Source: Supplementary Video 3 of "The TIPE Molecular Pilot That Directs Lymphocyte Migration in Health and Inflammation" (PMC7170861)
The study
The authors ask what two TIPE-family proteins, TNFAIP8 and TIPE2, do in the migration of mouse leukocytes, comparing cells from wild-type mice with cells from mice lacking one or both proteins.

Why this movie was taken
It is the wild-type recording of a neutrophil pair; the other movie shows double-knockout cells. Blood neutrophils (over 70% pure) were loaded into a collagen IV-coated Ibidi µ-slide and rested for 30–45 min, then the chemokine CXCL1 (200 ng/ml) was added to one reservoir, at the top of the chamber. Single greyscale panel; cells appear as bright spots on a dark background, and the paper does not say what stain or signal makes them bright. Spinning disk microscope, 10× magnification, about 45 s between frames. The printed clock runs from 00:00:00 to 01:21:04 (h:min:s). Scale bar 50 µm.

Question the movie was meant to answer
How do wild-type neutrophils move when CXCL1 is supplied from one side, in what direction and how fast?

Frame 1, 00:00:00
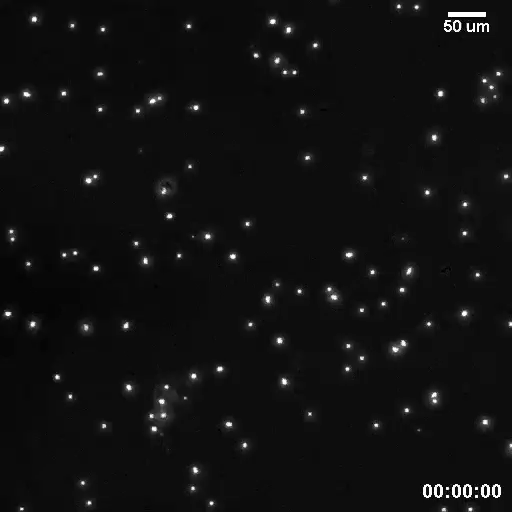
These are mouse blood neutrophils resting on collagen IV, about a hundred of them scattered over a field roughly 670 µm wide, and they are about to be tested for their ability to read a chemokine gradient. Neutrophils are known from other work to sense CXCL1 mainly through CXCR2, a Gi-coupled receptor. Its signalling raises PI3K products and Rac activity on the side facing more chemokine, so actin pushes out a front there while RhoA and myosin contract the rear. TIPE-family proteins bind phosphoinositides and are thought to help set up this front-to-back asymmetry. Wild-type cells have both TNFAIP8 and TIPE2, so they provide the reference for the double knockout.

At time zero the cells lie singly or in pairs and small groups, with no crowding toward the CXCL1 reservoir at the top, as expected for a population that has settled but not yet migrated directionally. Most are compact spots about 10 µm or less across, and none shows a resolvable leading edge or tail, though at 10× a thin lamellipod could be missed. Polarity and motility therefore cannot be judged yet. With purity just over 70%, some spots are probably other leukocytes, and the hazy patch around one lower cluster may be cell debris or a clump.

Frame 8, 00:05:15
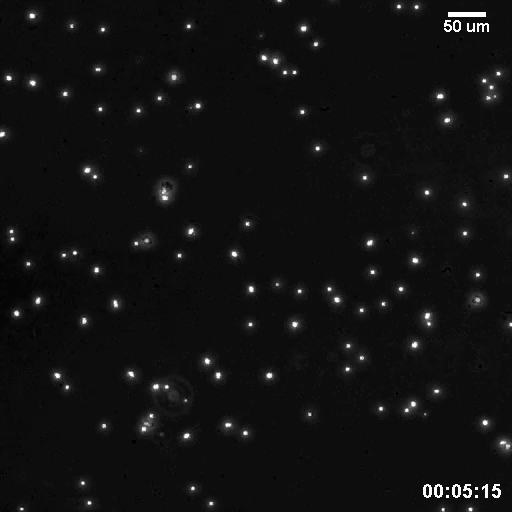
The neutrophils are already moving, and most of those that move go toward the CXCL1 reservoir. One cell low in the field climbs about 45 µm in 5 min, roughly 9 µm/min; a handful of others gain 25–35 µm, while the typical bright mover ends about 24 µm from its start (4.5 µm/min). Since several shift within the first 45 s, these cells were probably polarised by the start, with actin-driven fronts too thin to resolve here.

The bias is clear but imperfect: several cells veer sideways, and few move appreciably away from the source. That fits a young, shallow gradient, where small left–right differences in CXCR2 signalling leave room for random turning, though this is a guess. Steering need not be the whole cause: a few smaller, dimmer cells and tiny spots also rise, at about 2 µm/min, so a slow flow toward the reservoir could be carrying unattached bodies.

Many other cells stay fixed, including tight pairs and groups. The stationary spots tend to be smaller and fainter than the movers, so some may be contaminating leukocytes or dying cells rather than unresponsive neutrophils. The haze I called debris now shows faint rings, suggesting an out-of-focus object instead.

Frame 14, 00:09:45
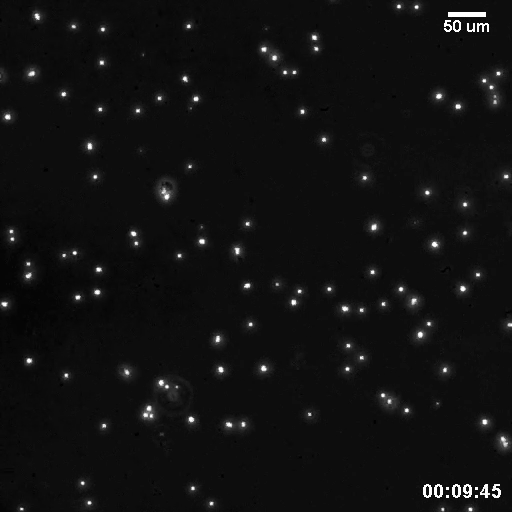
The population keeps climbing toward the CXCL1 reservoir at a similar pace: several neutrophils gain roughly 25–35 µm in 4.5 min (about 6–8 µm/min). One cell climbs steadily away from its stationary neighbour for the whole interval, the persistence expected if a single actin-driven front is stabilised facing the source.

Others show how loosely direction is held. One of the fastest runs mostly sideways, about 40 µm. Another moves obliquely for over 2 min, then nearly stops beside a non-moving cell. A few, including one at mid-field and one near the reservoir, shift 15–20 µm away from the source. Their fronts may be reorienting, or contact with neighbours may steer them; these frames cannot distinguish the two.

The small static pairs still have not moved, so exposure time alone has not recruited them. Some movers dim and gain a halo for a frame, then brighten again, probably from changes in shape or focus, so my earlier use of faintness to suggest contaminants or dying cells was weak.

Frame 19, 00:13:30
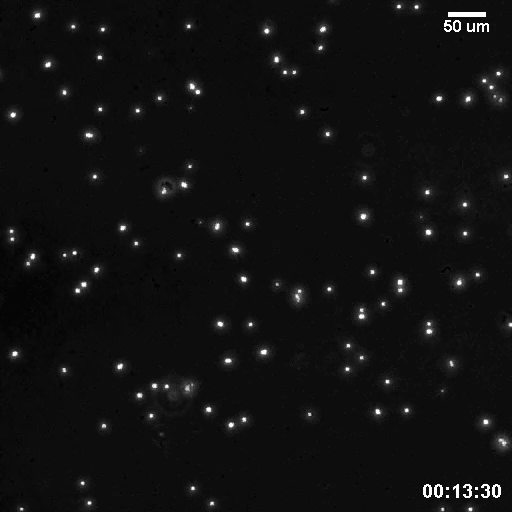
The wild-type neutrophils keep working toward the CXCL1 reservoir, and this interval shows that contact with other cells does not necessarily stop them. In the lower cluster of three, two cells pull free within about a minute of each other and climb about 30 µm, leaving the third in place, so adhesion between them was probably weak. Another neutrophil climbs past its stationary neighbour, and one leaves the large ring-shaped body. My earlier description of fixed groups was therefore too broad: some mix motile and non-motile cells.

The fastest movers still average about 7–8 µm/min, with many nearer 4–6. Heading remains loose: one cell travels about 35 µm mostly sideways, and two neighbours separate, one climbing while the other retreats obliquely by about 20 µm.

Smaller bodies now point to a second process. About a dozen small cells and tiny spots have risen at roughly 2 µm/min since the start, yet their successive steps show no persistence, whereas the bright neutrophils tend to carry on in the direction of their last step. Unattached bodies jiggling thermally in a slow flow toward the reservoir would move this way. The bright cells crawl by themselves, but carriage may add to their climb, so the upward bias alone no longer proves steering.

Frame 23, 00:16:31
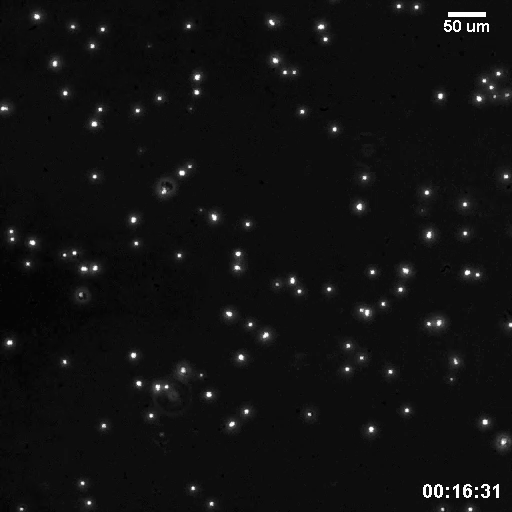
The wild-type neutrophils keep crawling mainly toward the CXCL1 reservoir, with no sign that the response is fading. Many gain 15–25 µm in 3 min (about 5–8 µm/min), and two cells low in the field rise 20–25 µm.

Several pairs now separate the same way: one neutrophil leaves toward the source while its smaller partner stays put. In other pairs the mover instead shifts around its static partner without leaving. Contact therefore seems to delay or deflect migration in some cells, probably through weak adhesion or simple obstruction.

Direction remains probabilistic. One cell heads steadily away from the source for about 25 µm, looking more like sustained misorientation than a brief turn. One cell at mid-field nearly stalls as another climbs up beneath it.

A previously sharp cell, just left behind by its neighbour, becomes a dim ring. It has probably lifted off the collagen or changed shape; one frame cannot show whether it is detaching or dying.

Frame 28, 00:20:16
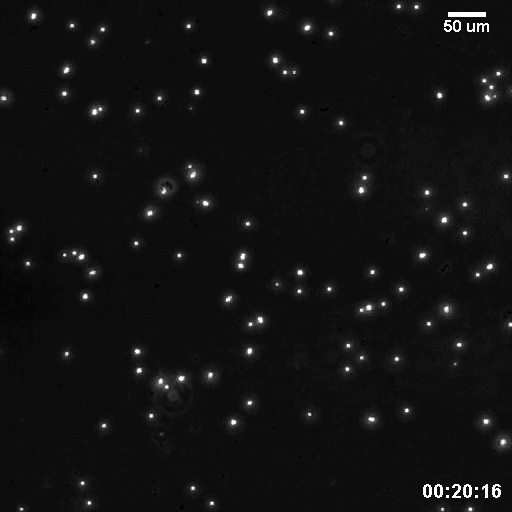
The wild-type neutrophils keep crawling mainly toward the CXCL1 reservoir at a similar pace. The fastest rise about 26–30 µm in 3.75 min (7–8 µm/min), but only a few gain 20 µm or more, and the typical bright mover ends about 16 µm from its start. Motility therefore persists; it reports the crawling machinery, not whether CXCR2 has desensitised. Small cells and tiny spots again rise, by nearly 3 µm/min, so slow carriage toward the reservoir remains a rival explanation for part of the bias.

Encounters with stationary cells are now common, and their outcomes differ. One neutrophil runs mostly sideways into its static neighbour, stays close for a minute or two, then leaves on the far side. Two others climb off their static partners, while several new movers arrive beside static cells or pairs. This exchange favours brief contact over stable clustering, though a short-range attractant cannot be excluded.

Steering remains noisy. One cell dips slightly, then climbs. Retreats are small, about 9–11 µm, one of them mostly a sideways run of 18 µm, and one cell slips out of the field sideways.

The dim ring I suspected of detaching or dying is sharp again within 45 s and stays so, so that change was a passing one of focus or shape.

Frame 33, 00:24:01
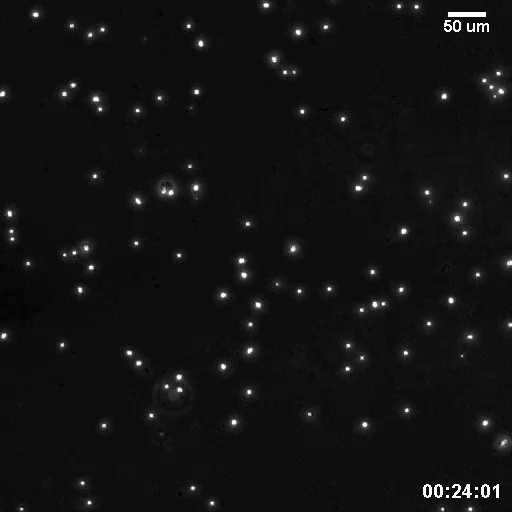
The wild-type neutrophils remain biased toward the CXCL1 reservoir, but progress is less uniform. One cell at mid-field runs obliquely toward it for about 40 µm (nearly 11 µm/min), the fastest steady run noted so far, and several climb 20–30 µm, some leaving static partners. Many others gain only 8–15 µm, and a few nearly stall. One interval cannot tell gradient decay or desensitisation from ordinary pausing.

Two cells travel roughly 12–20 µm away from the source, and others cross sideways, so fronts still wander although the receptor system is intact. One climber becomes a dim ring for a single frame yet ends about 30 µm nearer the source, so that appearance is compatible with active migration.

Beside the large ring-shaped body, a bright cell appears within 45 s as another disappears from a nearby pair. A direct move would be too fast for crawling, so brief detachment or two separate events seems likelier.

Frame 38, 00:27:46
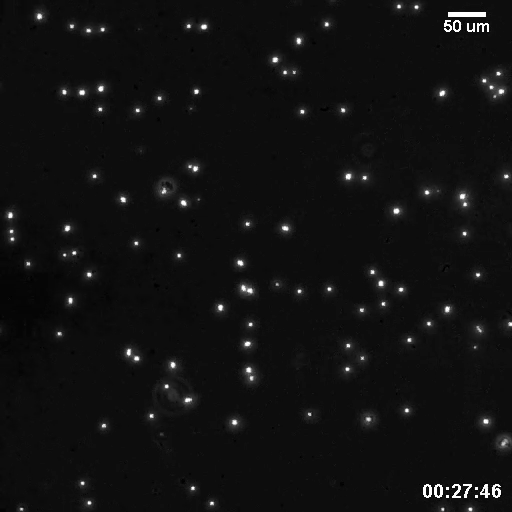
The wild-type neutrophils show no lasting slowdown: one near the left edge climbs obliquely about 35 µm (over 9 µm/min), and several others gain 25–30 µm toward the CXCL1 reservoir. The uneven progress of the last interval therefore looks more like pausing than a loss of motility.

Direction is looser than speed. Climbers still outnumber retreaters, but roughly eight cells move 9–21 µm away from the source, and another crosses about 33 µm almost straight sideways. Motility thus stays high while steering weakens in some cells, perhaps because the gradient is shallow or their fronts are reorienting; one interval cannot show a lasting change. Small, non-persistent bodies keep rising at nearly 3 µm/min meanwhile, so the carrying flow has not reversed and cannot account for these retreats.

Two mid-field neutrophils moving in opposite directions meet, one descending about 18 µm, partly as a dim ring, before sharpening beside the other. Another cell leaves the upper ring-shaped body heading away from CXCL1. Elsewhere one climber passes a static neighbour while others reach static partners, so encounters still have mixed outcomes. A tiny spot follows a small cell at about 25 µm. Both rise in the same direction at the same rate, as nearby unattached bodies would in a shared flow, so a tether is not needed.

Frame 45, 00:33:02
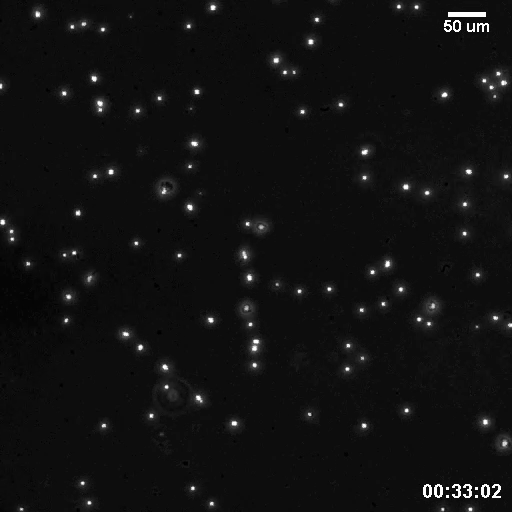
The wild-type neutrophils recover only part of their earlier bias toward the CXCL1 reservoir. The best cells cover 33–40 µm in 5.25 min (about 6–7.5 µm/min), and several leave static partners behind, but of some 26 bright movers about 14 climb clearly while six retreat, little better than in the last interval and weaker than at the start. Motility is intact; whether steering, the gradient or the cells' responsiveness has weakened cannot be told from paths alone.

A minority clearly misread direction. One runs about 31 µm sideways toward a static cell, another drops about 20 µm, and one veers sideways then away for roughly 27 µm, ending against a stationary cell. The mid-field pair that met earlier now splits, one climbing about 17 µm and the other retreating about 25 µm, so contact neither bound them nor gave them a shared heading.

The tiny spot is still about 25 µm from its small neighbour after both shifted roughly 25 µm. Other small bodies rise at nearly the same rate, about 3 µm/min, so a shared slow flow explains the constant spacing more simply than a dragged fragment, and no connecting strand is resolved.

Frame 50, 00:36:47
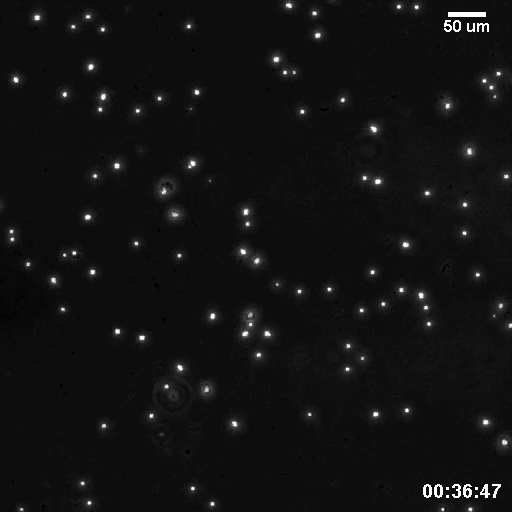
The wild-type neutrophils keep crawling toward the CXCL1 reservoir without slowing. The best climbers cover 27–35 µm in 3.75 min (about 7–9 µm/min), and others gain 12–24 µm.

Steering remains looser than speed. One cell runs about 37 µm almost sideways toward a static cell (nearly 10 µm/min), while another descends steadily for about 26 µm until it meets a static cell. A touching pair in the lower mid-field splits, its members climbing to opposite sides of a non-moving cell.

A small cell rises about 18 µm beside a larger neutrophil, leaving a static cell it had just drifted up against. The contact did not set it moving: it has been climbing at a nearly constant rate since the start, with no persistence between steps, so it is probably an unattached body carried by slow flow rather than a towed or newly motile cell.

The trailing tiny spot closes to about 16 µm from its small neighbour, and another tiny spot climbs about 21 µm while its nearest mover heads elsewhere. Independent jiggling on a common drift would vary the spacing in this way, and my tether explanation now looks poor.

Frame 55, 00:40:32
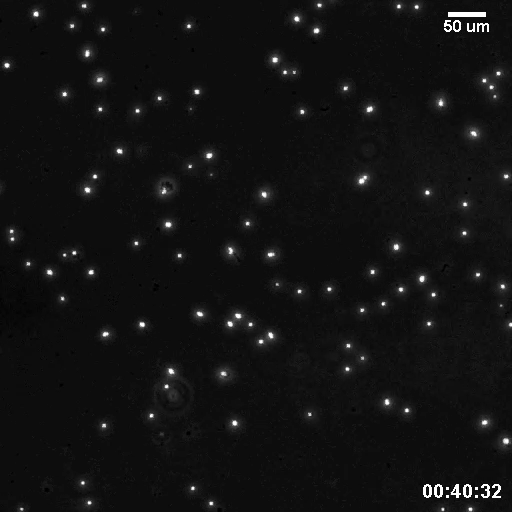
The wild-type neutrophils keep crawling toward the CXCL1 reservoir, with no slowdown approaching 41 min. One climbs steadily for about 36 µm (nearly 10 µm/min) to a static cell; another leaves its static partner and covers about 33 µm obliquely. Several gain 18–25 µm, but one near the reservoir retreats steadily about 20 µm and several drift sideways, so steering still limits them more than motility.

The touching mid-field pair parts in opposite directions. One member now trails a dark streak pointing back toward its former partner, perhaps a rear membrane strand or dragged debris.

The small cell rises another 19 µm or so while its gap from the larger neighbour widens from about 18 to 25 µm, so the neighbour is not pulling it. Small and tiny bodies as a group rise close to 4 µm/min here, which suits slow flow carrying what is not attached. The tiny spot, having closed up earlier, lags about 25 µm behind its small companion again, as two bodies jiggling independently in that flow could.

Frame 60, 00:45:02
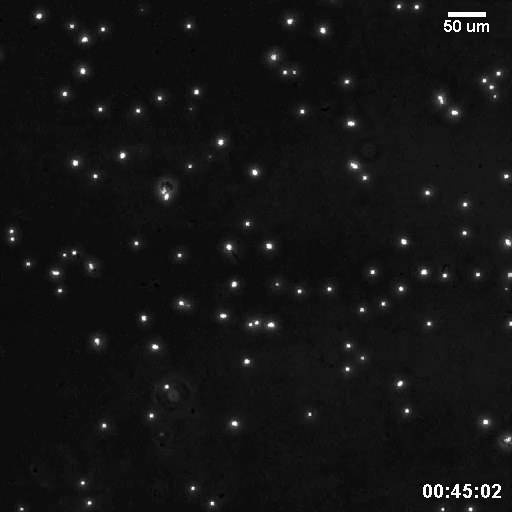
The wild-type neutrophils keep climbing toward the CXCL1 reservoir at undiminished speed 45 min in. The best cover 37–42 µm in 4.5 min or less (about 8–9 µm/min), including one leaving the lower cluster, which appears as a hazy ring midway but keeps advancing. One cell still moves steadily about 31 µm sideways and away, so some fronts remain misdirected.

Another cell creeps for 3 min, then shifts about 29 µm within 45 s to reach the upper ring-shaped body. That is nearly 40 µm/min, far above any steady run here, so it probably lost its grip on the collagen briefly rather than crawled.

Not every climber is crawling. The small cell I had thought might be towed rises another 29 µm or so even as its larger neighbour turns back, and two small cells leave the field at the top. They take steps without persistence and rise steadily at about the same rate as the tiny spots, over 4 µm/min in this interval, so slow flow toward the reservoir probably carries them. That rate is above the bright neutrophils' average climb of about 3 µm/min, so the climb by itself cannot be credited to CXCL1. The cell with the dark streak nearly stalls, leaving that streak unexplained.

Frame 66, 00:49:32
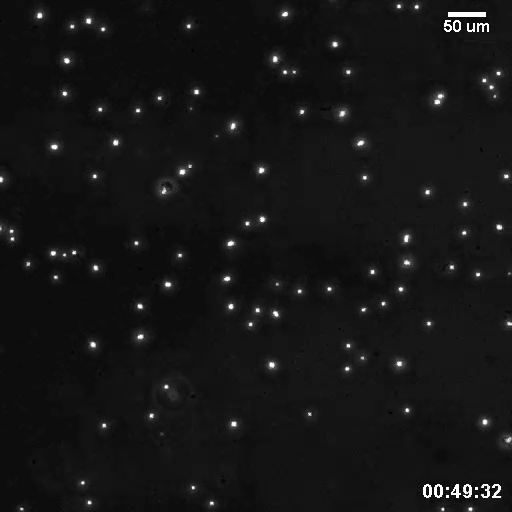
The wild-type neutrophils are still climbing toward the CXCL1 reservoir at a similar or slightly better pace. The best cover 30–36 µm in 4.5 min (about 7–8 µm/min), and several leave static partners. Steering errors persist: one cell crosses about 33 µm almost sideways, and another near mid-height retreats about 23 µm.

Movement is also sorting the population. In the lowest fifth of the field, every remaining cell moves by no more than about 2 µm, so both the crawlers and the small drifting bodies have left that zone and only attached, immobile cells remain. Little replaces them from below, perhaps because few free or responsive cells lie there.

A bright cell rounds the edge of the upper ring-shaped body, then leaves obliquely toward the source and reaches a small static cell, so the body obstructs it without trapping it.

A tiny spot climbs about 29 µm and keeps 24–26 µm from a bright mover. Other small bodies rise at a comparable rate, near 4 µm/min, so a link between the two need not be invoked, though it is not excluded. The stalled cell's dark streak vanishes while the cell barely moves, so loose debris or a retracted or broken strand all remain possible.

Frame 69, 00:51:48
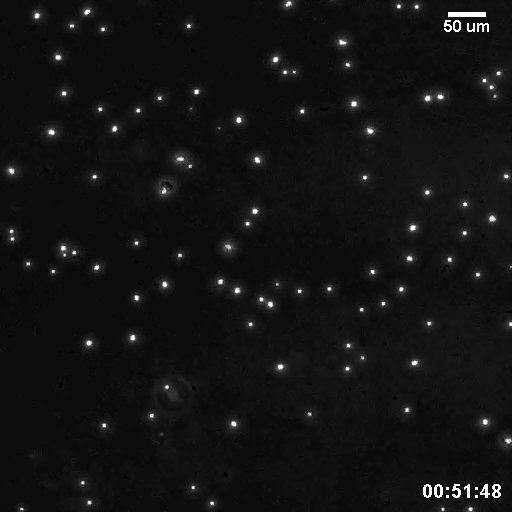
The wild-type neutrophils climb toward the CXCL1 reservoir more uniformly than in any interval so far. Several gain 17–23 µm in 2.3 min (about 7.5–10 µm/min), though the fastest slows as it goes. Steering errors are mostly sideways rather than reversals: one cell runs steadily about 19 µm almost straight across, while clear retreats stay around 5 µm. The small and tiny bodies that lack persistence also rise fastest now, at about 4.5 µm/min, similar to the bright cells' mean of about 4. Better alignment may therefore reflect stronger carriage toward the reservoir as much as better steering.

The lowest fifth stays immobile and nothing refills it, supporting the sorting described earlier.

One neutrophil pauses for about 45 s, then covers roughly 15 µm to reach a static pair. Another leaves its static partner, and a small cell rises about 15 µm, as it has steadily from the start, while a larger neighbour closes in.

Two dark streaks stay essentially in place as nearby neutrophils leave, favouring debris on the collagen over membrane strands. The tiny spot's gap widens slightly, from 24 to about 28 µm, so any tether must stretch.

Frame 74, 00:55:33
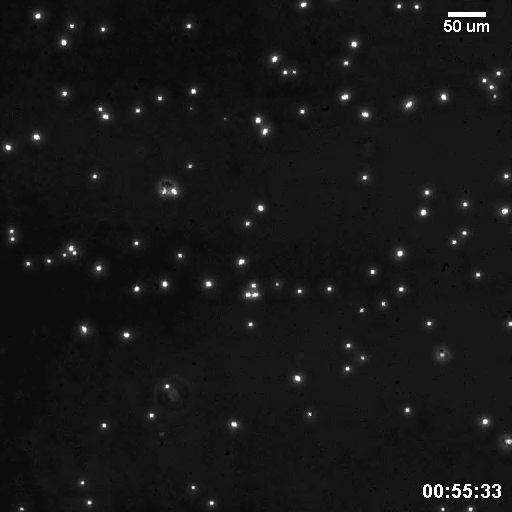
The wild-type neutrophils keep their speed, but this interval contains much sideways travel. The fastest climber gains about 37 µm toward the CXCL1 reservoir (nearly 10 µm/min), while another cell runs about 37 µm mostly across. Two others move 26–28 µm sideways and away. Actin-driven motility therefore remains intact while steering varies: bright cells average only about 2 µm/min of climb, less than the small drifting bodies (about 3.5), though one interval cannot establish gradient loss.

At lower mid-field, a small cell rises about 20 µm and a larger one follows; a third approaches from the side, slightly away from the source, making a tight trio. The small cell has risen at nearly the same rate since the start without persistence, so it is probably a drifting body the two crawlers happened upon. Short-range attraction, possibly through LTB4, cannot be excluded.

A neutrophil climbing away from the upper ring-shaped body disappears as another bright cell appears at that body within 45 s. A direct jump of about 60 µm is too fast for crawling; detachment or two separate events remain possible.

The tiny spot's gap widens from 28 to about 43 µm as its mover turns sideways, weakening my tether explanation and favouring independent movement.

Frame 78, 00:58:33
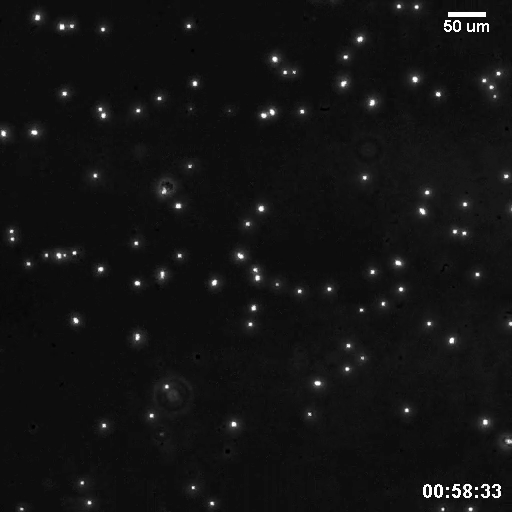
The tight trio at lower mid-field breaks up within about 90 s, which weakens my suggestion of LTB4-driven gathering there. One neutrophil drops about 17 µm away from the CXCL1 source, while the other two climb 20–25 µm and stay close together.

Motility remains intact: one cell near the reservoir climbs about 34 µm in 3 min (roughly 11 µm/min), among the fastest steady runs so far. A neutrophil also climbs about 28 µm past its companion and ends slightly ahead, so contact did not block it.

Steering is still mixed. One cell runs about 27 µm almost sideways, another crosses a static group, and one leaves the upper ring-shaped body heading about 19 µm away from the source.

Sorting has now extended upward. As a hazy cell sharpens and climbs about 22 µm out of the lower third, only the sideways runner still moves appreciably there.

The tiny spot climbs about 12 µm, with its gap near 45 µm, so a link remains unresolved.

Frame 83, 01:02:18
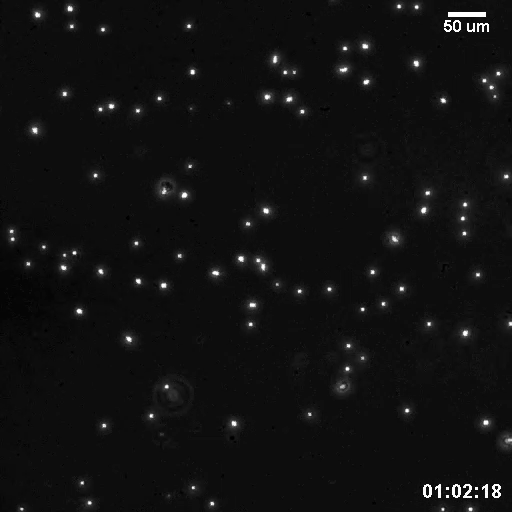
The wild-type neutrophils are still crawling mainly toward the CXCL1 reservoir after an hour, but unevenly. The best climbers cover 28–32 µm in 3.75 min (about 7.5–8.5 µm/min), while several bright mid-field cells gain under 8 µm. Since fast cells persist, pausing or local adhesion is likelier than a population-wide loss of motility. The bright cells' mean climb, about 3 µm/min, still only matches that of the small non-persistent bodies, so directed sensing is not separable here from carriage by slow flow.

A tight pair near the reservoir splits, one member briefly turning into a hazy ring before sharpening, and both climb 25–28 µm. Other neutrophils leave small static partners behind.

The sideways runner in the lower third travels another 33 µm or so, drifting slightly away from CXCL1, until it nears a static group. Its heading has persisted across two intervals, which suggests a stable but misdirected front and shows that crawling neutrophils are not simply swept along. Other cells retreat 11–17 µm.

The two cells left from the trio still climb together, about 15 µm. Their gap opens to roughly 18 µm and then closes to 10. The smaller is probably drifting rather than crawling, so their company needs no mutual attraction, though weak adhesion remains possible.

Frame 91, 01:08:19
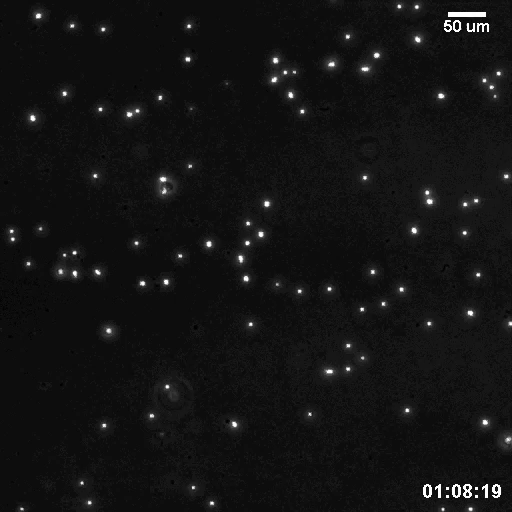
The wild-type neutrophils keep crawling toward the CXCL1 reservoir at 68 min. The best climber rises steadily about 49 µm in 6 min (just over 8 µm/min) to a static group, and others gain 30–40 µm, although some neighbours barely move. Motility therefore has not run down.

The former sideways runner climbs to the static group, lingers, then moves off past it, ending about 26 µm away and slightly nearer the source. Its misdirected front was therefore not permanent. Elsewhere, two cells travel 26–29 µm mostly sideways, and one near the reservoir drifts about 19 µm sideways and away.

Two neutrophils near the source meet, touch for a few minutes, then one climbs off. In the pair left from the trio, the larger overtakes the smaller, and they climb about 43 and 27 µm as their gap opens to about 20 µm, so any mutual attraction or adhesion is weak. The smaller keeps the steady, non-persistent rise it has shown throughout, as a carried body would.

The tiny spot climbs about 25 µm with its nearest mover now roughly 60 µm away, so it is not tethered. Its steps are as random as before about a steady upward drift, which favours carriage by slow flow over fragment motility.

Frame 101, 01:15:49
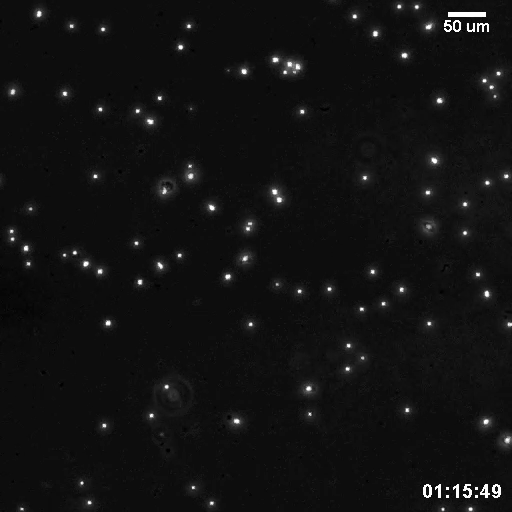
The wild-type neutrophils keep crawling toward the CXCL1 reservoir at 76 min: one skirts its static partner and climbs steadily about 53 µm (roughly 7 µm/min), and others gain 40–50 µm. Actin-driven motility therefore persists, whatever share of the climb is due to CXCL1.

Near the reservoir, one neutrophil climbs about 40 µm to a static pair while another crosses about 45 µm sideways to the same place. Short-range attraction could explain this, but so could chance, and a third cell leaves that area sideways. It ends about 21 µm from the tiny spot, which rises about 18 µm meanwhile; their spacing changes too freely for a tether, and the spot's directionless jiggling on a steady rise again suits passive drift.

The pair left from the trio separates fully: the smaller cell rises about 19 µm and stops at a static cell, while the larger climbs obliquely about 50 µm to join another mover. This argues against a lasting bond, and the small cell's halt is what a drifting body would do on lodging against an obstacle.

The former sideways runner now heads about 34 µm sideways and away from CXCL1, so its earlier correction did not last.

